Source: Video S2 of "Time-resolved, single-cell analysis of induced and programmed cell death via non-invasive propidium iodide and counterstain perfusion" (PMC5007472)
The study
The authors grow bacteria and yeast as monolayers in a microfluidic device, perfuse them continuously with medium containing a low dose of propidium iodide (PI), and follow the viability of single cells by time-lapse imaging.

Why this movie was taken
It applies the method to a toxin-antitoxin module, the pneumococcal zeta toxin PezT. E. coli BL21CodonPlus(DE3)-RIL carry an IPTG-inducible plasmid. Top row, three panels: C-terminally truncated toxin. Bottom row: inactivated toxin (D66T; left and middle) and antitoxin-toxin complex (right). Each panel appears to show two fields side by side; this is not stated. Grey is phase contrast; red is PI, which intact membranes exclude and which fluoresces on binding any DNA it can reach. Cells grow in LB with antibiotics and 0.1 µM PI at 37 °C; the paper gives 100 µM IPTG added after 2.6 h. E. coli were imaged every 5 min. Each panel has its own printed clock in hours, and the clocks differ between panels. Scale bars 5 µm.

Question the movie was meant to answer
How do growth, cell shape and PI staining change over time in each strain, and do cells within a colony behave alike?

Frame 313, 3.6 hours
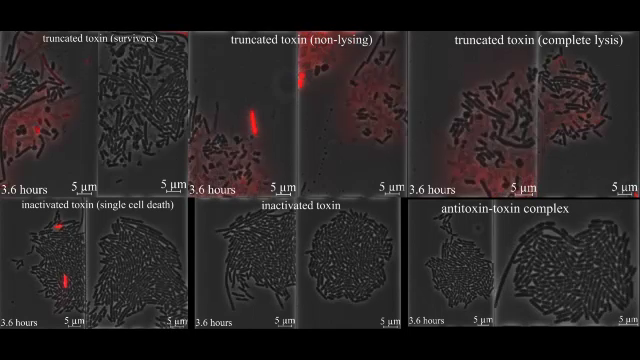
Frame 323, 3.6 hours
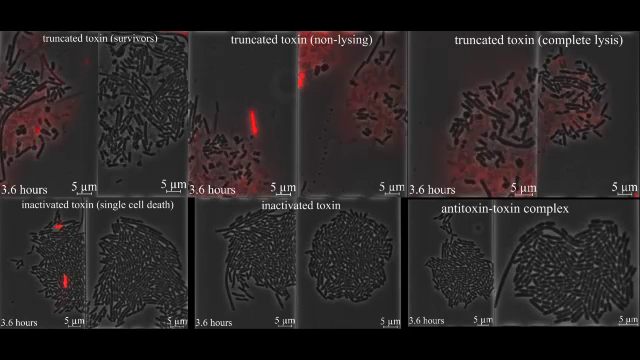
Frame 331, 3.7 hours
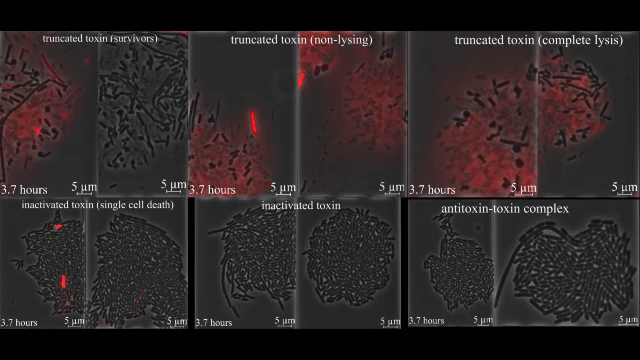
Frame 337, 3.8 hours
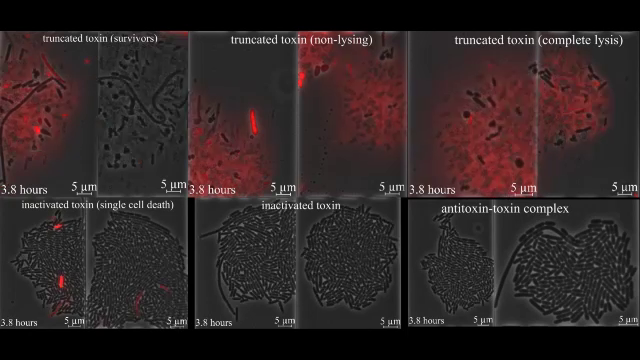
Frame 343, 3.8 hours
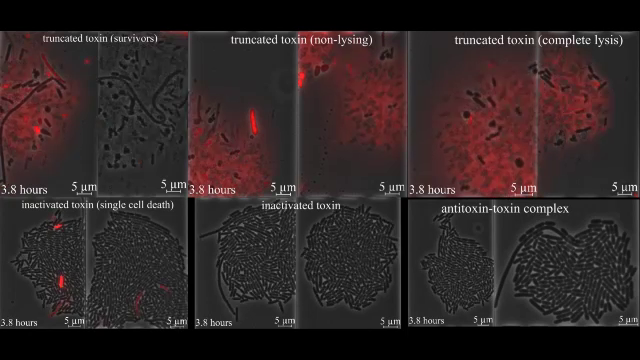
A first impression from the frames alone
PI reports lysis late: a colony empties almost unstained, then becomes one of the brightest fields. Seen: the sheet opens from 3.6 h and most cells are gone by 3.8 h with almost no PI. Haze becomes clear only from about 3.9-4.0 h and is very strong by 4.6-5.5 h, although few dense cells remain to burst. Other truncated-toxin fields show haze during their collapse. Inference: DNA may stay in ghosts or compact nucleoids that bind 0.1 µM PI slowly, PI may be locally depleted by neighbouring DNA, or delivery may differ between fields. For a method that uses PI as a viability readout, a delay between loss of phase density and staining would bias death times.

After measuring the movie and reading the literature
Movie display hides early staining of bursting bacteria
In the movie one bacterial colony seems to burst without staining and to light up later, but the paper's own figure of the same field at the same moment already shows red DNA stain where cells burst, so the unstained period probably comes from how the movie was displayed.

Raw dye images with known scaling do not exist here, so the decisive test, a per-cell delay between bursting and staining, cannot be run. What follows is from the compressed movie and from published stills compared by eye.

The truncated zeta toxin makes E. coli burst about an hour after induction, and propidium iodide should then redden released DNA. In the movie the right 'survivors' field departs from this: 1 of 6 truncated-toxin fields. Its red excess is 0.0 through 3.8 h, 23 at 4.1 h and 112 at 5.5 h, while the other five read 22-41 at 3.7 h. Dark cells half-clear at 3.76 h, close to 3.58-3.75 h elsewhere, but red reaches half of its final value at 4.37 h against 3.65-3.80 h. The clearance measure is rough.

Figure 4f contradicts the claim that this colony emptied almost unstained. Its 3.7 h panel matches frame 331 cell for cell, yet shows red haze over emptied areas and several red cells or ghosts; the movie has zero haze and one dim spot. At the end the difference reverses: frame 551 is much more saturated than the 5.6 h panel. A movie display with a higher cut-off and higher contrast explains both. So would separate scaling of the figure panels, which I cannot exclude. In the inactivated-toxin control field, 2 of 2 stills agree with the movie.

Seen: the mismatch between figure and movie. Inferred: clipping as its cause, about 0.75. Untested: whether staining in this field was genuinely weaker or slower than in its neighbours once haze was present. Red does climb to 5.5 h while others plateau by about 4.3 h. Scarce dye meeting a large amount of DNA could do that, and the top of the field leads slightly, but five sister fields with the same nominal dye stained promptly, and lysis order is a confound.

The source says extracellular DNA stained immediately, and no delay was found in its text, Figure 4 or the supplement passages read. Video S1 offers no equivalent: its ethambutol panel reddens gradually without emptying first. Bulk work on the same toxin saw strong dye influx preceding death. My searches found no report of the delay.

Verdict: in one field of the movie the silent period is there; in the experiment it is probably a display artefact. Haze onset should not be timed from this field of the video. A general bias of death times is not supported.

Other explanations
1. PI supply-limited staining (released DNA exceeds available 0.1 uM dye). FOR: red climbs steadily from 4.0 to about 4.6 h and slows later, with few dense cells left; the top strip leads the interior at 4.0 h (25.8 against 5.9-14); an order-of-magnitude estimate (assumed genome number and chamber height) puts binding sites in large excess. A debris dot in the neighbouring field dims from 172 to 42 at 3.6 h and partly recovers, but focus or display could do that. AGAINST: 5 of 5 sister fields with the same nominal dye stained during collapse; the top may have lysed or leaked first; the supplement reports no fluorescence gradient across chambers, though for C. glutamicum. About 0.35 as contributor to the late climb, 0.12 as main cause of the silent phase. Untested: dose, flow.
2. DNA held in ghosts that bind slowly: the 3.7 h figure already shows red ghosts, but not all ghosts are red there, so a delay in some cells is not excluded. About 0.05.
3. Video compression losing weak colour: other panels keep signals of a few units in the same frames. About 0.05 as sole cause.
4. Later lysis in this field: half-clearance is within about 0.2 h of the others. About 0.03 as main cause.

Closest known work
Nearest: PMC5007472 (source, opened): same field, staining called immediate, haze shown at 3.7 h. What is left as new: only the note that Video S2 and Fig. 4f disagree in this field.
PMC3062530 (opened, passages): same toxin in E. coli; bulk PI influx followed during lysis, described as a strong rise preceding the onset of death. Differs: bulk, more PI, no late haze.
PMC4337318 (opened, passages): SYTO9/PI pitfalls (affinity, background, weak PI signal); no lysis-to-stain lag in passages read.
PMC10896071 (opened, passages): explosive lysis scored by morphology beside PI in P. aeruginosa; no lag in passages read.
PMC13484751 (opened, abstract only available): phage lysis with GFP loss and PI uptake.
PMC6482146 (not opened, abstract from search): extracellular nucleic acid makes PI overstate death in adherent E. coli.

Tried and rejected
- Chroma loss as sole cause: weak red survives in other panels at the same frames.
- Display offset across the whole movie: 2 of 2 control stills agree with the movie by eye.
- Debris dot as brightness standard: too variable.
- Staining front: top leads, but lysis order and inflow are not separable.
- Red cell in this field, peak 168 at frame 299, gone by 311: lysis or a display change both fit, so not used.
- First dark-area threshold was insensitive in this field; a relative threshold was used instead.
- Figure pixels could not be read by script; figure comparisons are by eye.

